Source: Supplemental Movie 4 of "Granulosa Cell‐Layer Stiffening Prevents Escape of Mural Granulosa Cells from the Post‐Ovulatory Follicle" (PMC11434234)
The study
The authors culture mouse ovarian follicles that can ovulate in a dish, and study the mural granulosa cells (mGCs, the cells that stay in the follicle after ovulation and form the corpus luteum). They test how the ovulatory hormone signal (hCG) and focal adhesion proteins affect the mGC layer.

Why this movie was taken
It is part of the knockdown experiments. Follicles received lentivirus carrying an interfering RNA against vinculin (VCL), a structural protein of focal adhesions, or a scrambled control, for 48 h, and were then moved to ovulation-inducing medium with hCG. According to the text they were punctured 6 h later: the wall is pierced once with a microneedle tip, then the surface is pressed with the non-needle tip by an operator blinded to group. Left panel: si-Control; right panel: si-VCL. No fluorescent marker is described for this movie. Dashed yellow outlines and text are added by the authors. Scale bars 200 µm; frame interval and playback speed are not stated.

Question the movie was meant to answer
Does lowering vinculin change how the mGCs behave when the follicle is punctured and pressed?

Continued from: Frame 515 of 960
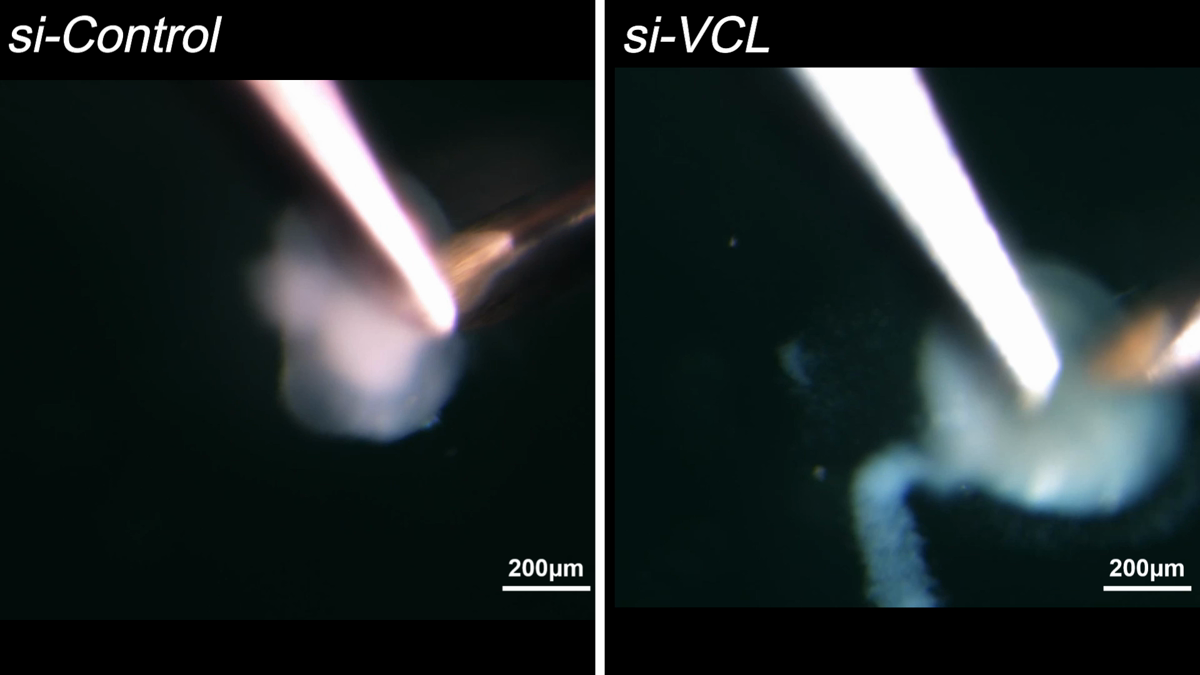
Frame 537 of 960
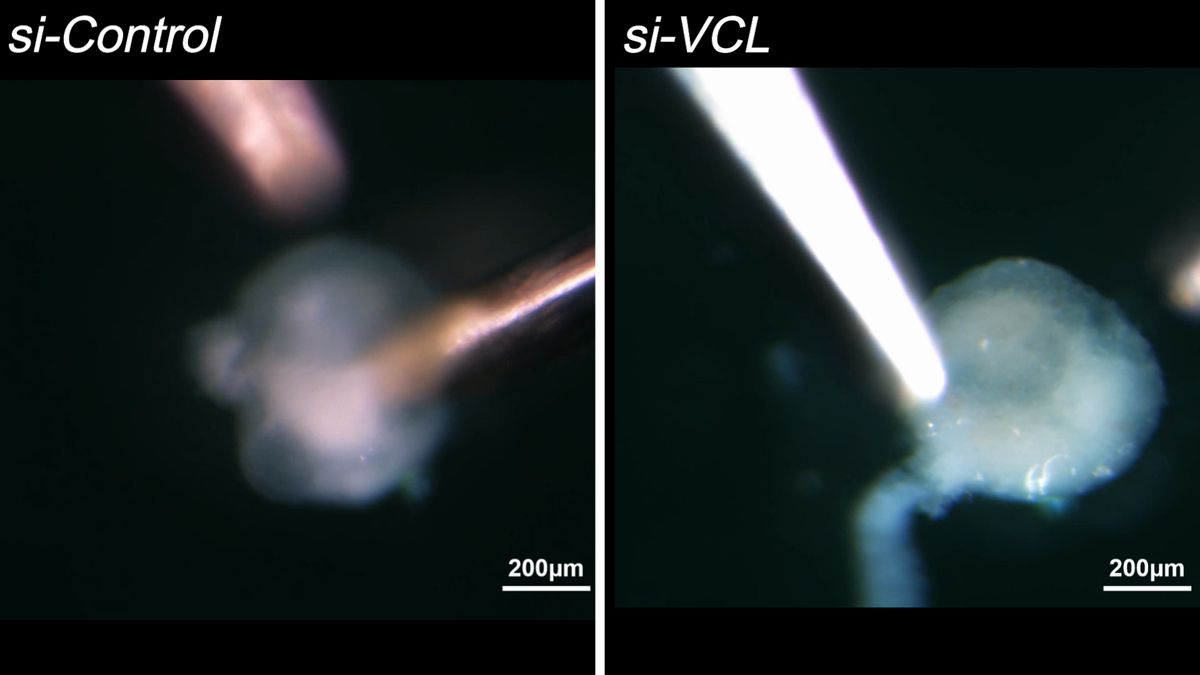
The vinculin-depleted follicle recoils when the tool lifts, but its released mGCs do not go back in. The indented body rounds up to about 0.55 mm, so the wall and remaining tissue still behave elastically, while the strand stays outside, joined at a rough, granular neck. Escape of these cells therefore looks irreversible on this timescale, as expected if they have lost their hold on the basement membrane rather than merely bulged under load. Inside, a greyer, more translucent area is now bordered by an opaque crescent, probably antrum or thinned wall beside retained granulosa cells, although the focus has also moved to the surface. The tool then slides to the neck, with no clear lengthening of the strand yet.

The control also relaxes once its pressing tool lifts. Its protruding clump is again compact, about 0.15 mm across, so the broadening I noted was probably temporary deformation or defocus rather than further escape. Its dense interior remains in place, and the difference in retention persists even without direct pressing.

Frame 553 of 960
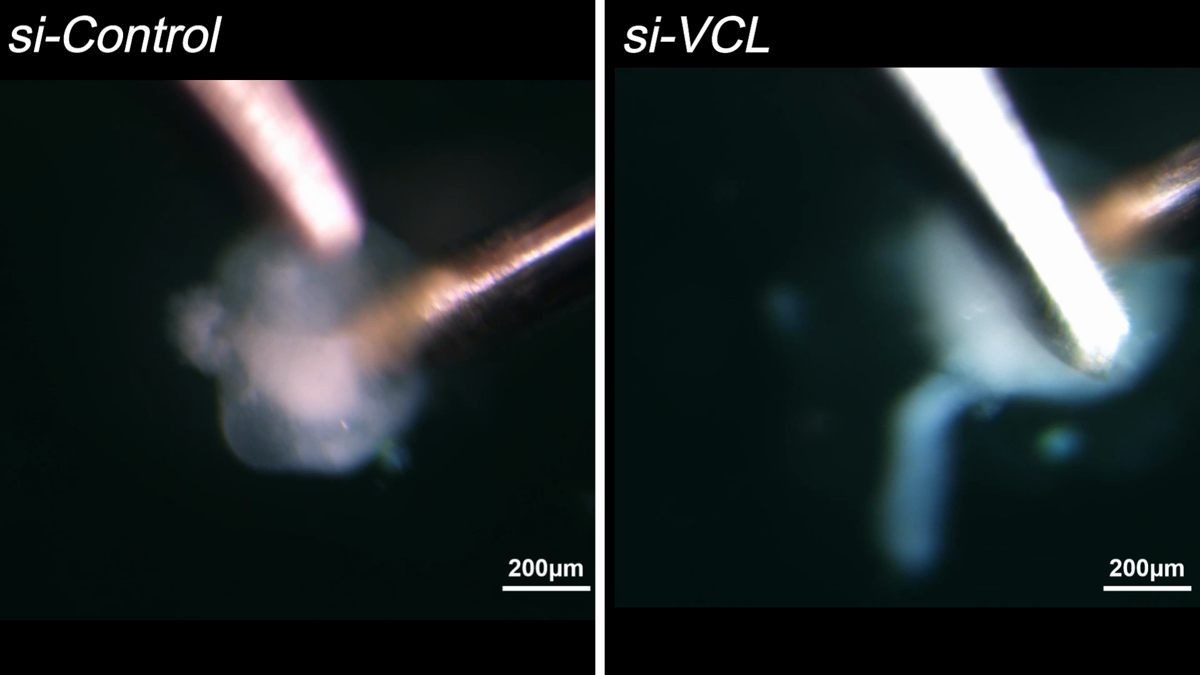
The vinculin-depleted follicle is compressed again, but its remaining granulosa cells do not visibly follow the strand out. The tool slides from the neck onto the body and then sinks in, so the tissue folds around it and bulges on both sides. The whole follicle shifts and pulls the strand along, bringing its blunt free end into view. The strand measures roughly 0.5 mm, no longer than the part seen beyond the margin earlier, although tilt could shorten it. Probably the loosest mGCs have already left and those remaining are better anchored, or this press does not drive tissue toward the hole.

The strand follows without breaking, so its cells still share mechanical contacts. A small, strongly refracting clump that lay against the follicle's margin now sits apart from it, either shed cells or debris left behind as the follicle moved.

The control is touched by its tool only near the end. Its clump, lobed like aggregated cells, stays attached and about the same size, while the dense interior stays inside. The pressing is unequal here, so this interval adds little to the comparison.

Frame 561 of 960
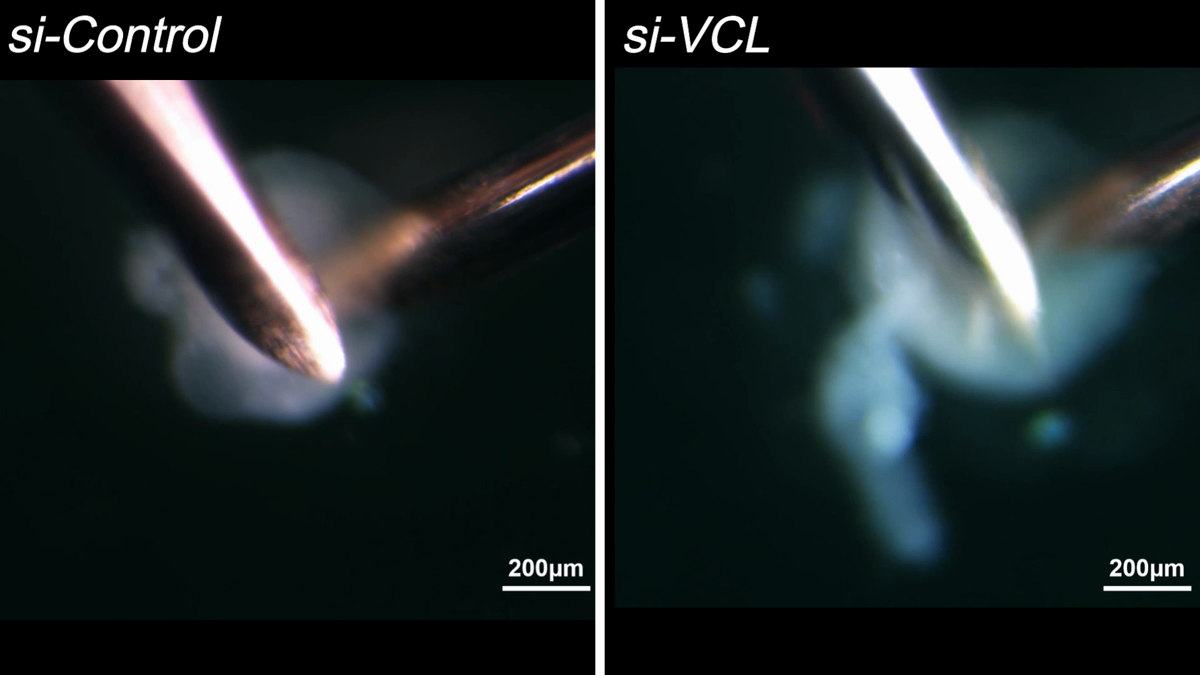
The vinculin-depleted follicle now gives up more tissue: as the tool presses across it, a separate tongue pushes out at the neck, then a thick, lobed mass swells there and continues into the older strand. The outside tissue grows from roughly 0.5 to 0.6 mm long, becomes almost twice as wide near the follicle and gains about half again in projected area, which favours fresh extrusion over simple swinging, although folding or tilt may contribute. This weakens my last suggestion that the remaining mGCs were better anchored; that press probably just pushed less tissue toward the hole. The new material stays joined to the strand, as expected if cells yield at the wall but still hold each other. A rounded, brighter body of about 0.1 mm within it could be the oocyte with some cumulus, or only folded granulosa cells, so not all the new tissue need be mGCs.

The control is also pressed across its body. It deforms into lobes, but its clump stays near 0.15-0.2 mm and no strand emerges. The contrast now holds with both follicles under load, though the forces remain unmeasured.

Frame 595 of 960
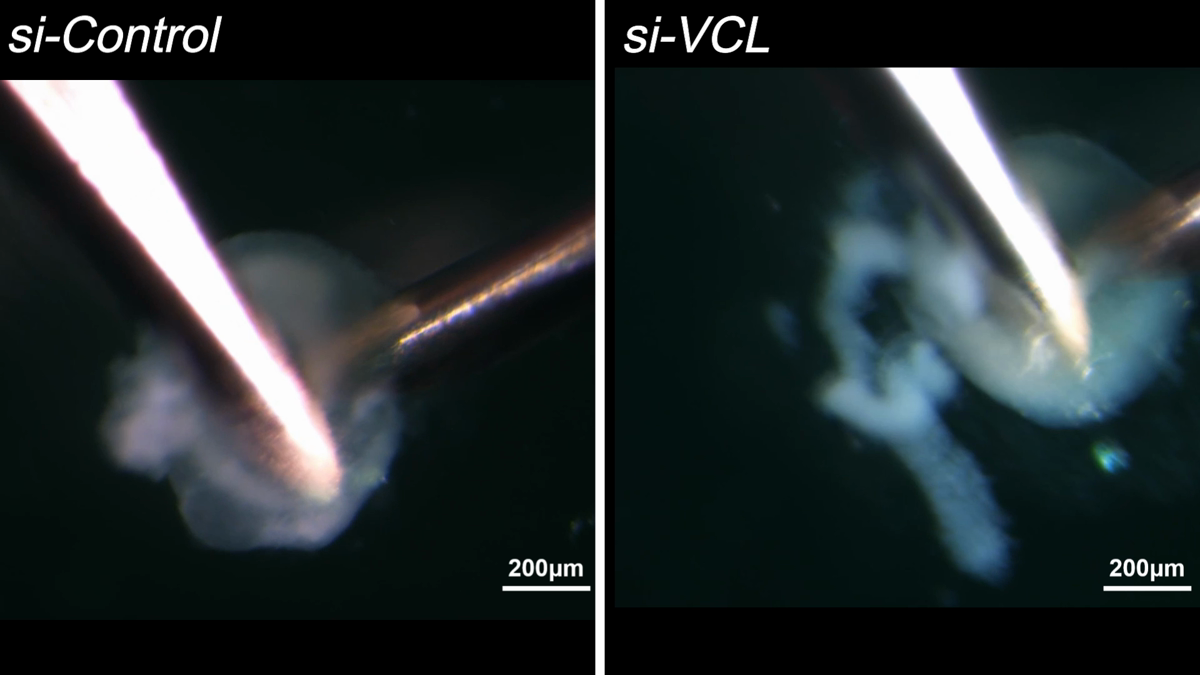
The vinculin-depleted follicle keeps extruding its granulosa cells as one connected cord. Early in this press, new tissue loops out from the neck and buckles into a lobed fold, pushing the older strand ahead of it. Along its bends the outside tissue now measures roughly 1.2 mm, about twice the previous length and still only 0.10-0.13 mm thick, then changes little while the tool stays down. The cells probably peel from the wall as a sheet and stay joined by cell-cell contacts or matrix, so each released stretch may drag on the next. The rounded body I thought might be the oocyte is no longer distinct, so folded granulosa cells now seem likelier. Opaque tissue still remains inside.

The control now yields too: more gradually, its clump swells to roughly 0.2 by 0.3 mm, about twice its earlier projected area, with a lumpy, cellular surface, although sharper focus exaggerates this. It forms no cord, so vinculin loss appears to lower resistance to escape rather than create an all-or-none difference, with force and hole size still unmatched.

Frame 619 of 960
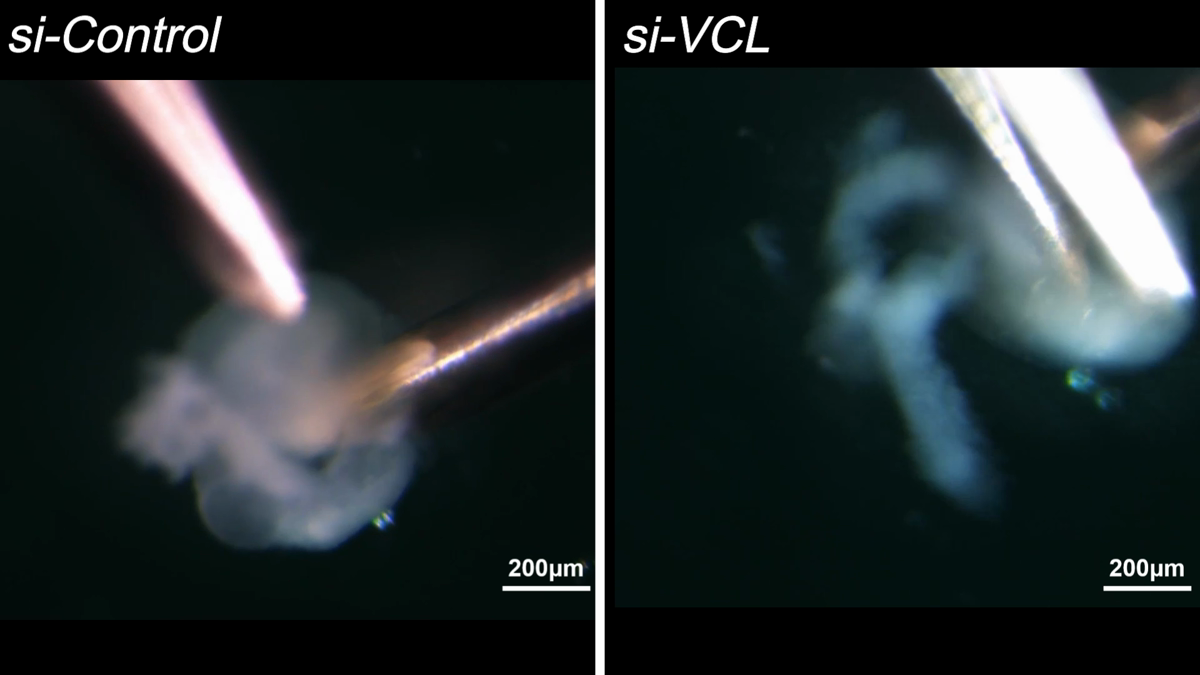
The control follicle recoils only partly when its tool lifts, and the extra tissue it gave up stays outside. The clump remains about 0.2-0.3 mm across after unloading, so the swelling I described last time looks like real escape rather than a bulge under pressure. The uncovered body shows a dense band running from the clump back into an opaque crescent inside. Probably the clump is the free end of a granulosa cell sheet whose remainder still holds to the wall, which would explain why it does not detach or lengthen into a cord. The follicle stays lobed, perhaps because antral fluid has leaked out, although the second tool also pins it.

The vinculin-depleted follicle hardly changes until the end, when its tool shifts and the body looks flatter. The cord moves and refolds with it, still connected, without clear lengthening, and defocus hides small additions. Both groups therefore retain some tissue, but the control still loses far less.

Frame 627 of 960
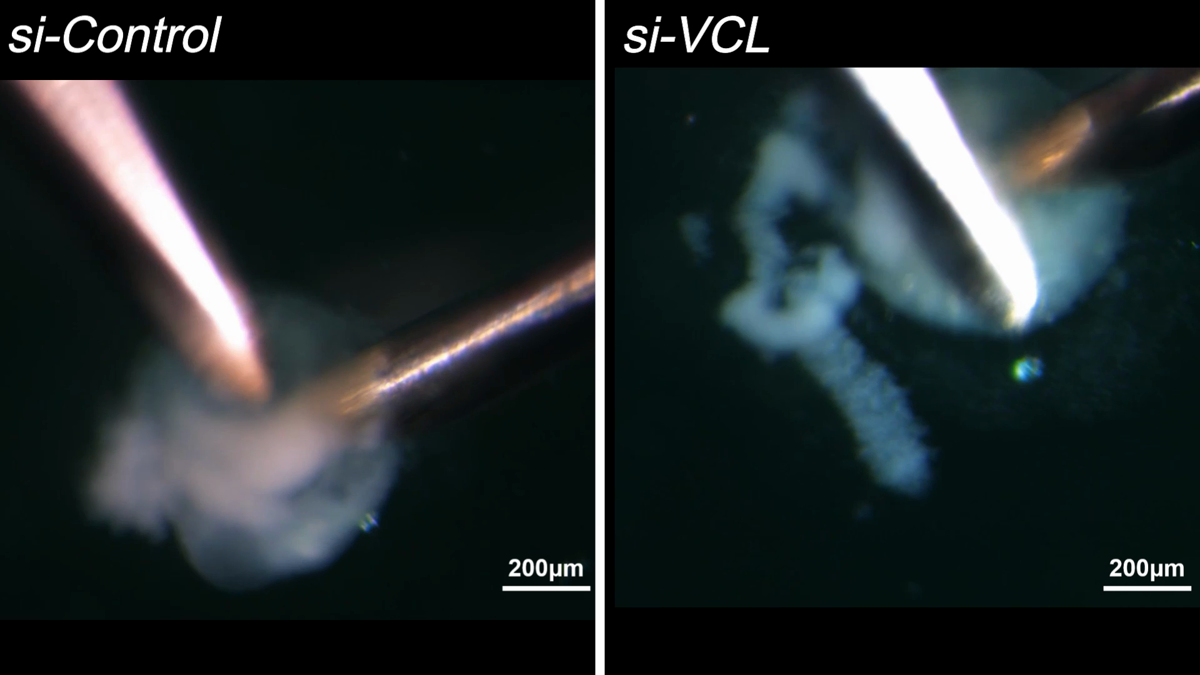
The vinculin-depleted follicle spreads under renewed pressing, but its released granulosa cells do not gain visible length. The body widens by roughly 10% as the tool is drawn across it, while the cord keeps its folds and blunt free end. Perhaps the loosely held tissue has mostly left, or this press does not push toward the opening; the hidden neck prevents a choice. Sharper focus now shows a knobbly free segment, with bumps about the size of cells or small cell groups, so cell-cell contacts or matrix probably still bind it. Early in the interval, cord, follicle and loose clump shift together, so that movement does not test their attachment. The newly uncovered flank is translucent, which fits partial emptying but also a thin, flattened wall.

The control follicle is pushed and tilted under its tool, yet its clump stays near 0.2 mm and forms no cord, with dense tissue still inside. The difference in retention therefore persists without clearly widening.

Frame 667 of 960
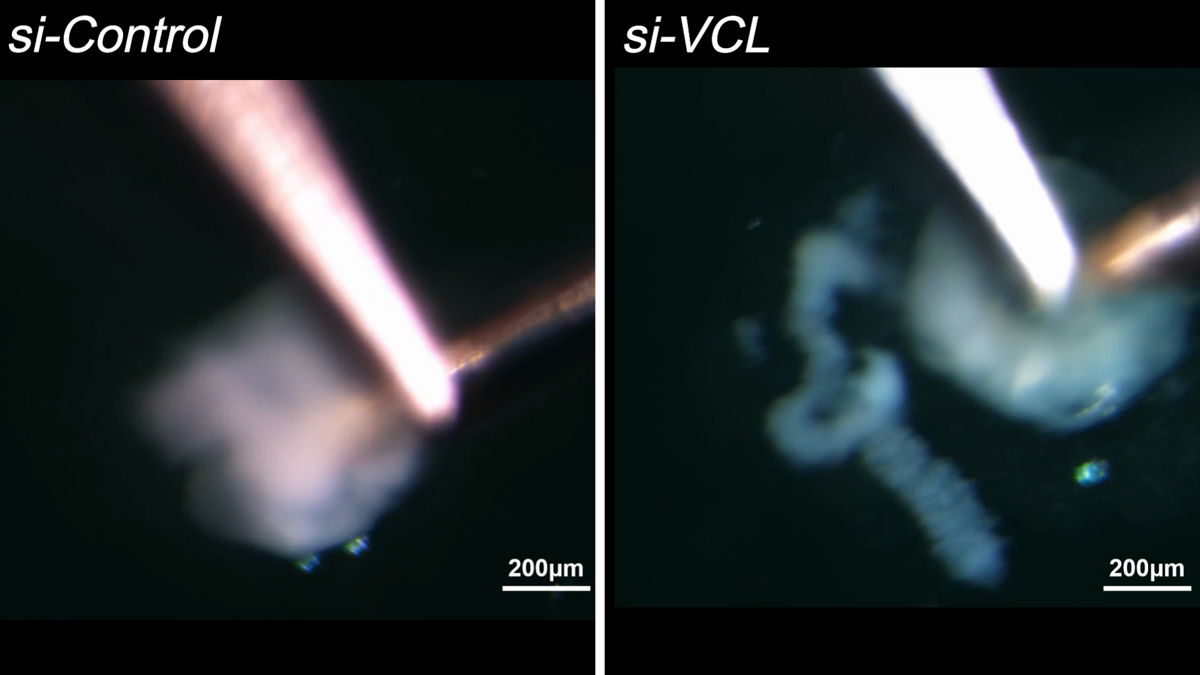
The vinculin-depleted follicle keeps most of what it still holds: as the tool draws back from its margin toward the second tool, a broad opaque crescent comes into view inside and the cord outside does not lengthen. This crescent is probably granulosa tissue still gripping the wall, so the loss remains partial. Follicle, cord and nearby specks shift together, so this does not test the cord's attachment, and its neck is too blurred to follow. The cord's free segment now looks cross-ridged, with ridges an irregular 30-70 µm apart, wider than a single granulosa cell. My "cell-sized bumps" may therefore be small pleats of a cell sheet buckled as it was pushed out.

The control's clump comes into focus as a lumpy aggregate of about 0.25-0.3 mm and holds that size under a steady press. Beside the tool, a translucent dome of wall contrasts with a dense band running to the clump, fitting thin or partly emptied wall next to retained cells. The tool then moves to the edge and the follicle tilts and defocuses, without forming a cord.

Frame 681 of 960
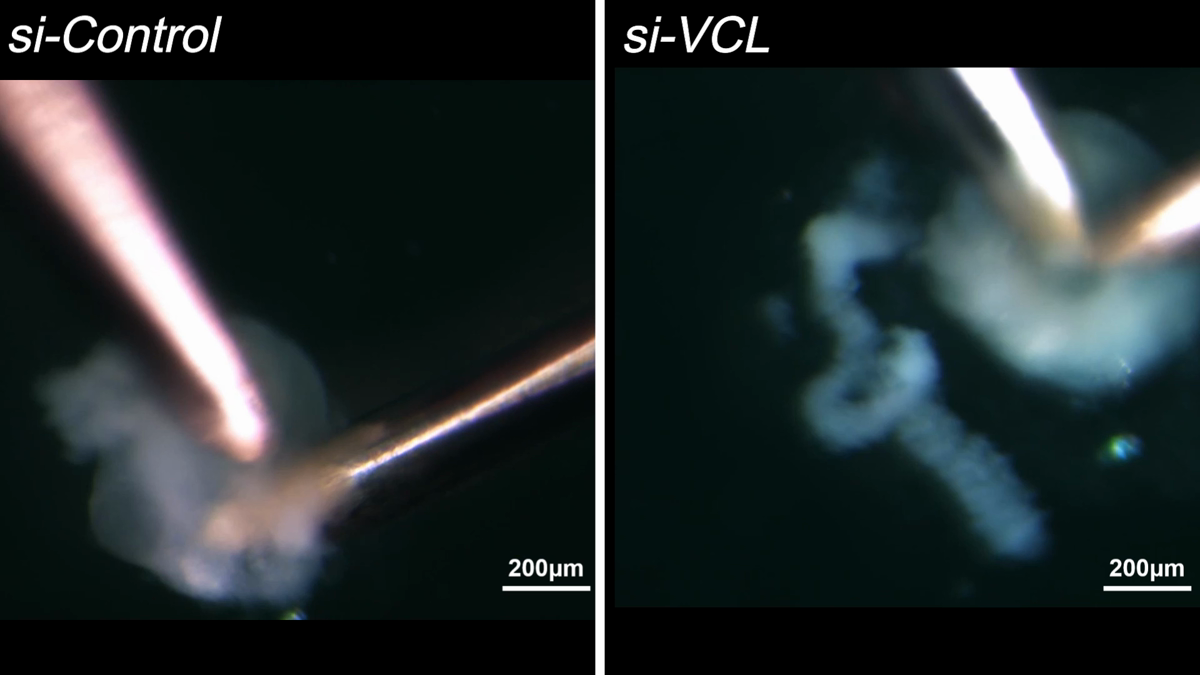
The control granulosa cells resist another full press: the tool lies across the follicle and spreads it, yet the escaped clump only shifts with the body and forms no cord. When the tool draws back, the clump is sharp again, lobed and still about 0.2-0.25 mm across, too close to its earlier size to claim new escape. Instead, a smooth, translucent dome bulges on the other side of the tool. This is probably thin wall with few cells behind it, displaced by the load, while the dense granulosa tissue linked to the clump keeps its hold elsewhere.

The vinculin-depleted follicle also shows a pale dome beside its opaque crescent as its tool moves back, so both follicles look partly emptied yet retain tissue. Its cord keeps the same loops and length. Cord, loose clump and specks shift together, so their movement does not test attachment. The free segment looks knobbly again rather than evenly ridged, which makes my pleat interpretation focus-dependent and less secure.

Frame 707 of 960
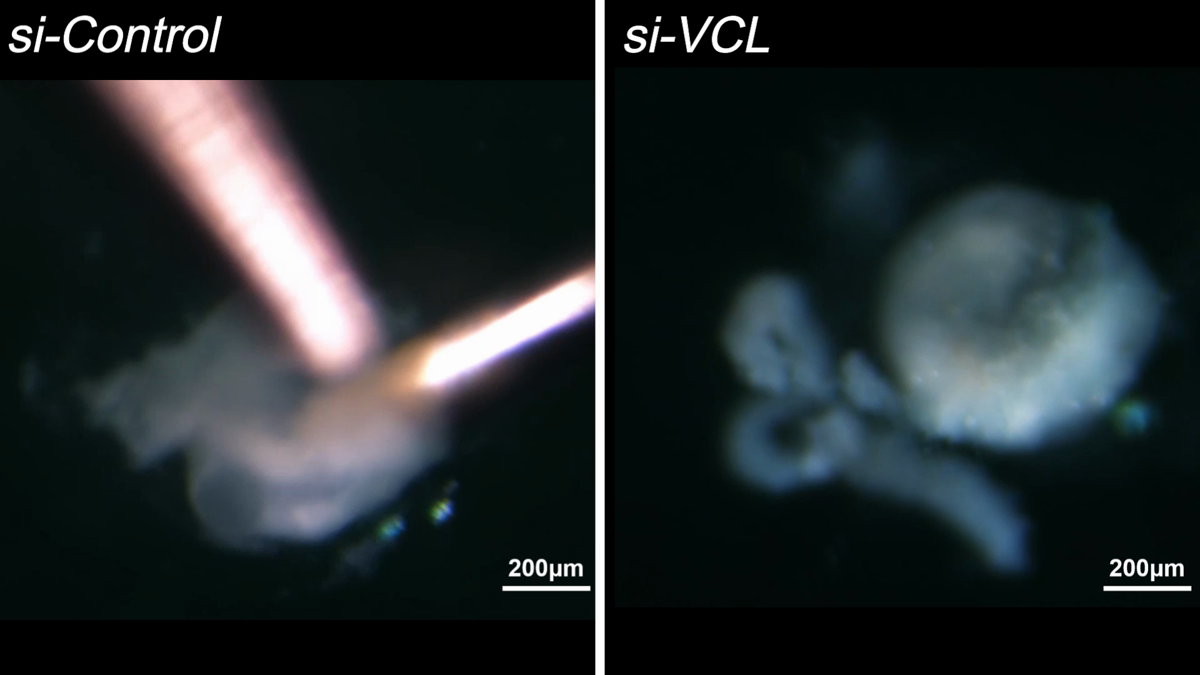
The vinculin-depleted follicle, freed from both tools, rounds up to a nearly circular body about 0.6 mm across, yet its escaped granulosa cells stay outside. The wall and remaining tissue therefore still recoil, so vinculin loss seems to affect cell retention more than gross wall integrity. The recoil is not a full return: the body looks some 20% larger in projected area than when it first rounded up before any release, although it has lost tissue, so it has probably flattened or slackened. A thick opaque crescent still surrounds a greyer centre, confirming partial release and probably marking retained mGCs beside antrum or thinner wall. The cord refolds into tighter loops near the follicle, with no sign of new extrusion. A short piece now lies between loops and margin; it could be the neck or a separate fragment, so continuity with the follicle is uncertain.

The control follicle is pressed hard again, partly out of view, and its clump returns unchanged at about 0.25 mm, still joined to a dense band. As its tool then shifts, the translucent dome is lost from view and the clump appears as a broader, ragged sheet, perhaps 0.3 mm across. This could be further escape or clump and body overlapping after a tilt, since focus also changes. It still forms no cord, and the faint wisps nearby may be shed cells or debris.

